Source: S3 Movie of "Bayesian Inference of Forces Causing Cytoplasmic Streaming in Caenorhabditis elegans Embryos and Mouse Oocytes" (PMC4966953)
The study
The authors measure cytoplasmic flow in one-cell C. elegans embryos and in mouse oocytes, and combine the measurements with fluid simulations to estimate the forces at the cell cortex that drive it.

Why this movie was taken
It is the 3D imaging of C. elegans embryos used to measure flow through the whole cell. Embryos are filmed inside anaesthetised adult worms (strain RT130) embedded in agar. VIT-2::GFP labels yolk granules, which are spread through the cytoplasm; they appear bright in a greyscale image. Imaging is by multi-view light-sheet microscopy (MuVi-SPIM): stacks of 41–81 planes, 1 µm apart, from four views, repeated every 5–8 s depending on the experiment. Scale bar 10 µm. No clock is printed. The caption does not say whether successive frames are time points, focal planes or different views, so a change between frames may be a change of plane or view rather than movement.

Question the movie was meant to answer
How do yolk granules move in different parts of the embryo, in three dimensions?

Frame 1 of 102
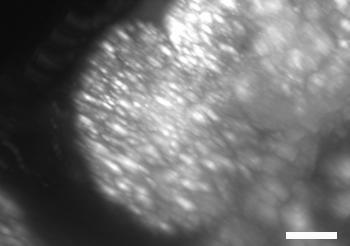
The large rounded body packed with VIT-2::GFP granules is probably the embryo of interest, still inside its mother. Vitellogenin is made in the worm's intestine, secreted into the body cavity and taken up by oocytes through the receptor RME-2, so the zygote inherits thousands of yolk granules. They serve as food store and, here, as passive tracers of the cytoplasm.

In one-cell embryos, other work shows that myosin II contracts the actin cortex and pulls it toward the anterior during polarity establishment. The cortex drags the adjacent cytoplasm with it, and because the cell is closed and its fluid nearly incompressible, the interior flows back toward the posterior. The experiment follows granules in three dimensions so that the cortical forces can be inferred from this flow.

At this moment, yolk fills the cytoplasm right up to a smooth, curved boundary, with no furrow evident within it. Granules lose definition deeper in the tissue, where scattering probably hides the far boundary. Their shared slant probably reflects the optics' poorer axial resolution, not streaming. The brighter yolk-rich body pressed against it may be a neighbouring embryo or oocyte. I see no clear pronuclei, so the stage and the anterior–posterior axis remain open, and one frame cannot show flow.

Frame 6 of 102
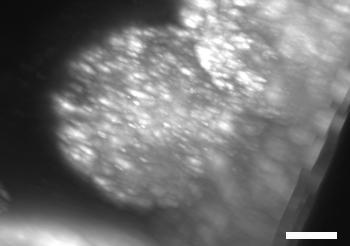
The whole tissue, rather than the cytoplasm alone, is turning relative to the viewer, so this is not streaming. A compact cluster of VIT-2::GFP granules moves about 7 µm deeper into the embryo, while a larger granule nearby drifts about 5 µm the opposite way, toward the free edge.

Opposed currents beneath the cortex and in the interior could produce that pattern in one cell, but the adjoining yolk-rich body moves with the cluster in almost the same direction and distance, and the embryo's free edge moves with the other granule. Cytoplasmic flow inside one cell would not carry its neighbour. Granules at different depths, sliding past each other as the viewing angle on a 3D stack changes, explain it better; the changing outline, the newly visible surroundings and the slanted limit of the imaged volume that comes into view fit this too.

The notch against the bright body marks the junction between the two bodies, not a cleavage furrow. Cortical flow would show only as granule motion left after this shared movement is removed.

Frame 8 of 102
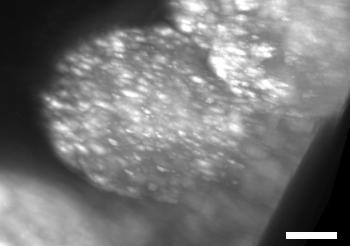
The embryo still gives no sign of streaming: its yolk granules keep their arrangement while separating in a smooth, depth-like pattern. VIT-2::GFP granules at the free edge shift about 2 µm outward together with that edge, whereas those near the adjoining yolk-rich body move 2–2.5 µm the other way, with that body itself moving nearly 3 µm alongside them. Such shifts should not be turned into flow speeds, because one cell's streaming cannot carry a second cell with it.

The animal is anaesthetised in agar, and the straight limit of the imaged volume swings round with the tissue, so a changing viewing angle on a 3D stack is the likeliest cause. The granule-poor strip widening beside the bright body is probably the junction seen more obliquely, not cleared cytoplasm or a pronucleus.

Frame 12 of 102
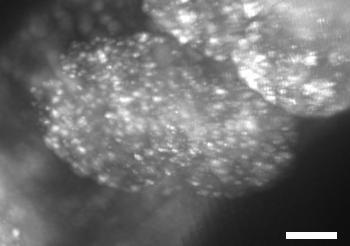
The embryo now looks like one complete ellipsoid, because the changing view brings out its far end; the cell has not grown. Yolk-filled cytoplasm reaches a second rounded end, giving an apparent length of about 50 µm and a width of about 30 µm, close to the known size of a *C. elegans* zygote. This supports the earlier idea that depth and scattering hid the far boundary. No furrow crosses the yolk field, which fits a single cell but does not establish its stage.

I still see no streaming. VIT-2::GFP granules near the adjoining body shift about 5 µm, that body's edge shifts about 6 µm the same way, and granules on the opposite flank barely move, a gradient that rotation explains well. Granules also become rounder and lose their shared slant, as expected of optical elongation. A small, smooth, yolk-poor patch near the junction could be a pronucleus, which would exclude yolk, but it could equally be an oblique cut through the cell's margin.

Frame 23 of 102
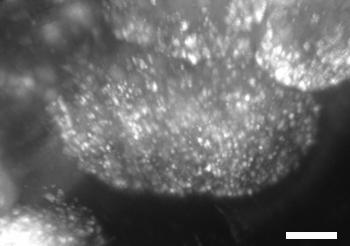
The embryo's turning in view slows and stops, so its cytoplasm can now be watched from a fixed direction. It keeps its ellipsoidal size, about 53 by 29 µm, while both ends shift 3–5 µm the same way and the adjoining yolk-rich body withdraws about 5 µm from the free flank. Granule steps shrink from about 0.6 µm to nothing by frames 21–22, and through the slowing the yolk keeps nearly the same local pattern in the embryo and its neighbours alike. Granules that kept streaming would lose that pattern, so the turn probably shows a single moment from many angles. In the last step, to frame 23, the outlines hold still but the granules inside are rearranged: the first sign that time is passing.

The yolk-poor patch near the junction does not become a distinct sphere, which weakens the pronucleus reading. The neighbour has a smooth interior bordered by dense yolk, perhaps an oocyte nucleus or merely uneven yolk packing. A third VIT-2::GFP-rich tissue enters view across a dark gap, possibly intestine, which makes vitellogenin, or another embryo. Yolk still spans the embryo without a furrow, consistent with one cell.

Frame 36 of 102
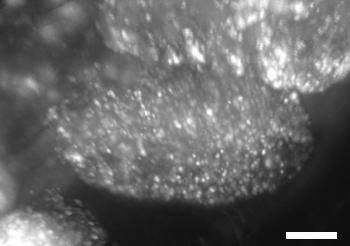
The embryo's yolk is rearranging inside an almost motionless outline, which is what granules moving in a living cytoplasm would do. It keeps its size (about 52 µm long) and its unbroken yolk field, with no furrow; its free flank and one end shift only about 1.5 µm and background tissue is almost fixed. The view has stopped turning, so each frame is probably a new time point. Granules still come and go in place, as they would when moving in depth, and the neighbours' yolk changes too.

No strong directed stream has formed. In the half beside the brighter neighbour, granules just under the free flank creep away from that end by about 0.2 µm per frame (about 0.03–0.04 µm/s at 5–8 s per frame), while the deeper cytoplasm and the other half show little net drift. That may be slow cortical creep. At the same end, a patch of cytoplasm stays poor in VIT-2::GFP granules.

The adjoining yolk-rich tissue now looks like two bodies divided by a narrow cleft, probably neighbouring oocytes or embryos. Granules partly fill the brighter one's smooth interior, which weakens the nucleus reading.

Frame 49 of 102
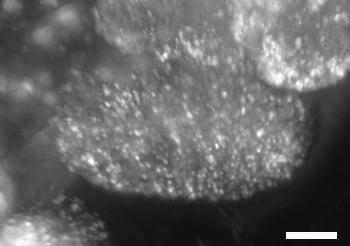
The embryo begins to stream: near the end of this interval granules in its interior start travelling toward the pole beside the brighter neighbour, and they fill a patch there that had been poor in yolk. Up to about frame 41 the interior shows almost no net drift and the patch persists. By frames 47–49 the VIT-2::GFP granules of that half advance about 1.2–1.4 µm per frame toward the pole, while those just beneath the free flank move little or the other way and the neighbour moves only 0.2–0.4 µm. At 5–8 s per frame that is roughly 0.1–0.25 µm/s after subtracting the shared drift. Granule density in the patch rises to the level of the surrounding cytoplasm, with the length of the cell little changed and no furrow.

In other zygotes, cortex pulled toward the anterior sends the cytoplasm toward the posterior (PMC7848089), so this pole is probably the posterior one. The movie does not show the myosin that would drive it.

Twice midway (frames 42 and 46) the embryo and the bright neighbour jump together by about 1–1.5 µm, then largely return. That is probably a small movement of the worm's contents, and not flow.

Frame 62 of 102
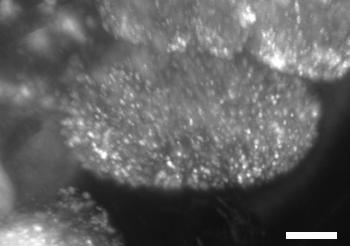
The embryo is streaming strongly. In the half beside the brighter neighbour, the interior flows toward that pole at about 0.8–1.0 µm per frame, while VIT-2::GFP granules within about 1 µm of the free flank stay put or edge the opposite way. The neighbours drift only 0.1–0.2 µm per frame, so most of this motion belongs to the embryo's own cytoplasm. At 5–8 s per frame the interior moves at roughly 0.1–0.2 µm/s. The fastest band lies some 8–13 µm in from the flank, and the other half of the cell barely exceeds the shared drift.

This is the paired pattern expected when the cortex is pulled toward the anterior and the incompressible interior returns to the posterior; it makes the pole beside the brighter neighbour the probable posterior. Most granules last only a few frames before leaving view, so the current shows in their collective motion rather than in long tracks.

The whole cell also drifts slowly, its flank and poles by about 2–3 µm, and in frame 54 embryo, neighbours and background jump together by about 1–2 µm and return, probably a brief movement of the worm. A yolk-poorer zone persists near the middle of the free flank without becoming a clear sphere. The cleft between the two neighbours becomes clearer, and no furrow crosses the embryo.

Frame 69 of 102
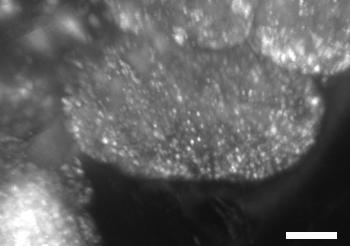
The embryo keeps streaming, and its cortical side now moves clearly against the interior. In the half beside the brighter neighbour, deep VIT-2::GFP granules advance toward that pole at about 0.85 µm per frame, slowing to about 0.3 by the end, while granules just beneath the free flank move the other way at about 0.4 µm per frame (about 0.05–0.08 µm/s at 5–8 s per frame). Anterior-directed cortical flow with a posterior return would produce this.

A yolk-poor spot appears about 7 µm from the probable posterior pole and shifts to about 4 µm from it, in step with the interior flow. The sperm pronucleus would exclude yolk there, so that is my leading guess, though the edge is not crisp. Shallow dips of about 1.5 µm come and go in the free flank; they could be cortical ruffles or a seam between fused views.

The VIT-2::GFP-rich tissue across the dark gap, possibly intestine, advances its tip 5–6 µm toward the embryo's opposite pole while its side edge retreats about 3 µm. Late on, the near half of the embryo and the duller neighbour drift together away from it at 0.3–0.4 µm per frame, as if pushed. The duller neighbour gains a sharp, rounded border, further support for separate cells.

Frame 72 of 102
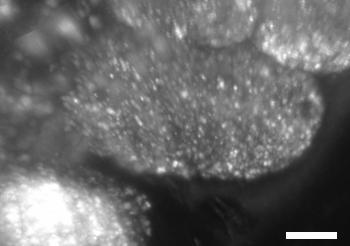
The yolk-rich tissue across the dark gap, possibly intestine, surges alongside the embryo's free flank while the embryo keeps its place and goes on streaming, so these are separate movements. Its side edge advances about 11 µm, with roughly half in the first frame step and little in the last. Its VIT-2::GFP-dense core fills out behind a sparser granular rim, and the tip that had neared the embryo's pole disappears. The first step would mean about 1 µm/s, possible for gut or body-wall contraction. The view is fixed and the embryo's far pole and the neighbours' borders shift under 1 µm, so a local displacement of this organ is likelier than a change of plane, though some tissue may also move in depth.

Inside the embryo, granules beneath the free flank still move away from the far pole, beside the brighter neighbour, while the deeper cytoplasm moves toward it. At that pole the yolk-poor spot, about 3 µm across, becomes clearer and stays about 4 µm from the edge. Its place at the end toward which the interior flows fits a sperm pronucleus better than a meiotic spindle, which usually lies at the anterior; uneven packing remains possible.

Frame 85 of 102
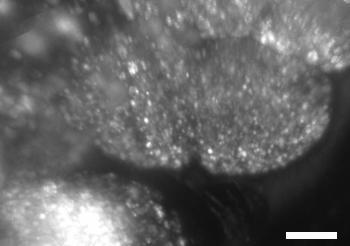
The embryo's free flank indents near mid-length while the cytoplasm still streams, so a pseudocleavage furrow is my leading guess. A dip of about 1.5 µm sharpens into a narrow notch about 3–4 µm deep, mostly from the middle of the interval on, with yolk bordering both sides. Other work places this furrow at the boundary between contracting anterior and relaxed posterior cortex (PMC6053242). Early cytokinesis remains possible; the fixed view makes a mere change of plane less likely. The notch shifts a few micrometres away from the probable posterior pole, as expected if the contracting cap is retreating toward the anterior.

In the posterior half the interior still moves toward the far pole, at about 0.6 µm per frame early and 0.3 late, while VIT-2::GFP granules under the flank move 0.2–0.3 µm per frame toward the furrow. The return flow is therefore weakening as the furrow forms. A bright cluster in the other half barely moves, which fits the weak flow there.

The far pole's yolk-poor spot blurs into a broader zone, while a smooth patch about 4–5 µm across appears toward the near pole. Pronuclei could exclude yolk in both, but neither has a crisp edge. The possible intestine's margin advances about 5 µm more.

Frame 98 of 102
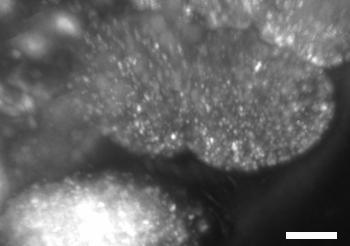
The embryo's furrow deepens into a slit and then opens, while streaming fades, a pairing that fits pseudocleavage better than cytokinesis. The notch narrows into a slit roughly 5 µm deep about a third of the way through, then becomes a broader dip between two rounded lobes: the lobe on the probable anterior side shallows to about 2 µm above the notch, while the posterior lobe still stands about 4 µm proud. In other zygotes the pseudocleavage furrow recedes without dividing the cell and flow stops as it disappears (PMC13630317), whereas a cytokinetic furrow normally closes. I see no clear membrane crossing the yolk, but the opposite flank lies against neighbours, so division is not excluded.

In the posterior half the interior now moves toward the far pole at only about 0.15–0.2 µm per frame, against up to 1 µm at its peak, while VIT-2::GFP granules beneath the flank still edge toward the furrow at 0.2–0.3 µm per frame. The notch itself moves about 1.5 µm farther from the far pole. The flank of the near lobe moves inward about 2 µm and the neighbour's border shifts similarly, so part of this is shared drift.

The near pole's smooth patch loses definition, further weakening its pronucleus reading.

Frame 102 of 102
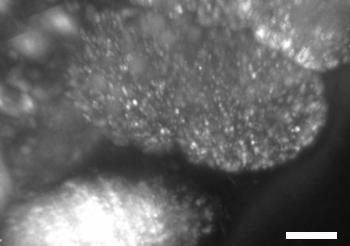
The embryo ends still furrowed but undivided as far as I can see, so pseudocleavage remains my leading guess. The notch persists as a step between the lobes. Shared drift explains part of the change: the notch moves about 2 µm and the far pole about 1–1.5 µm toward the near pole, and the bright neighbour's edge moves about 1 µm the same way.

Beneath the posterior flank, VIT-2::GFP granules move toward the furrow at about 0.55 µm per frame, more than twice as fast as the pole behind them, while the interior of that half barely moves. Relative to the cell, a weak countercurrent therefore survives, with the cortical side now the faster. With only a few steps to judge from, the rate is uncertain. In the near half, granules and flank move inward together at 0.3–0.5 µm per frame, which looks like bodily displacement and not flow turning in at the furrow.

Several smooth, yolk-poor patches, about 4 µm across, now lie in and around the near half. That is more than two pronuclei would explain, so uneven yolk packing or overlying cells seem likelier.

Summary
In one-cell *C. elegans* embryos, other work shows that myosin II pulls the actin cortex toward the anterior. The cortex drags the adjacent cytoplasm, and the interior flows back toward the posterior (PMC7848089). VIT-2::GFP yolk granules act as passive tracers of this flow.

Frames 1–22 show the embryo turning in view, probably at one moment: the turn slows to a stop with the granule pattern intact. A whole ellipsoid of about 50 × 30 µm emerges. From frame 22 the view is fixed and the yolk rearranges at every step, so these frames are probably time points, spanning about 7–11 min at 5–8 s each.

The cytoplasm is nearly quiet until about frame 41. By frames 47–49 it streams, fastest up to about frame 66, and the flow then declines. The free flank indents between frames 72 and 85, deepens to a slit of about 5 µm near frames 88–91, then opens into a step that persists at frame 102. Pseudocleavage is my leading guess; cytokinesis is not excluded. A yolk-rich tissue across the gap, possibly intestine, surges about 11 µm in frames 69–72, independently of the streaming.

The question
The movie answers this for one side of the embryo. In the half beside the brighter neighbour, interior granules flow toward that pole at about 0.8–1.0 µm per frame in frames 48–66 (roughly 0.1–0.2 µm/s), fastest some 8–13 µm in from the free flank. Granules just beneath the flank move the other way at 0.2–0.4 µm per frame, clearest in frames 63–83. Neighbours drift only 0.1–0.2 µm per frame over most of that time, so this is the embryo's own countercurrent, and the pole beside the brighter neighbour is probably posterior. The anterior half shows little more than shared drift. Interior flow falls to 0.3–0.6 µm per frame in frames 67–83 and to about 0.15–0.2 in frames 86–97. The companion movie of another embryo shows the same pattern, its interior slowing from about 0.17 to 0.02 µm/s as its furrow matures; published cortical flow averages about 4 µm/min, or 0.07 µm/s (PMC13630317). Movement in depth, and flow along the flank touching the neighbours, cannot be judged here.

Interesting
1. The interior flow starts abruptly (frames 42–49) and fades as the furrow matures (frames 72–98), while the furrow shifts away from the probable posterior pole. This fits one retreating, contracting anterior cortex driving both. I am fairly confident of the countercurrent and its decline, moderately of the furrow's identity. Imaging myosin II and membrane in the same embryo, and following whether the furrow regresses or closes, would test it.

2. A yolk-poor spot about 3 µm across moves from about 7 to 4 µm from the probable posterior pole (frames 65–72), in step with the interior flow, then broadens. It could be the sperm pronucleus carried or held there, or uneven yolk packing. Smooth patches in the near half (frame 102) are less certain. My confidence is low to moderate. Histone and tubulin markers would distinguish them and settle the stage.

3. The bright neighbour carries dense yolk along its edge and less inside (frames 49 and 72). It could be an oocyte with recently endocytosed yolk near its cortex, though scattering could dim its interior. My confidence is low to moderate. Testing could combine RME-2 and membrane labelling with pulse-labelled yolk.

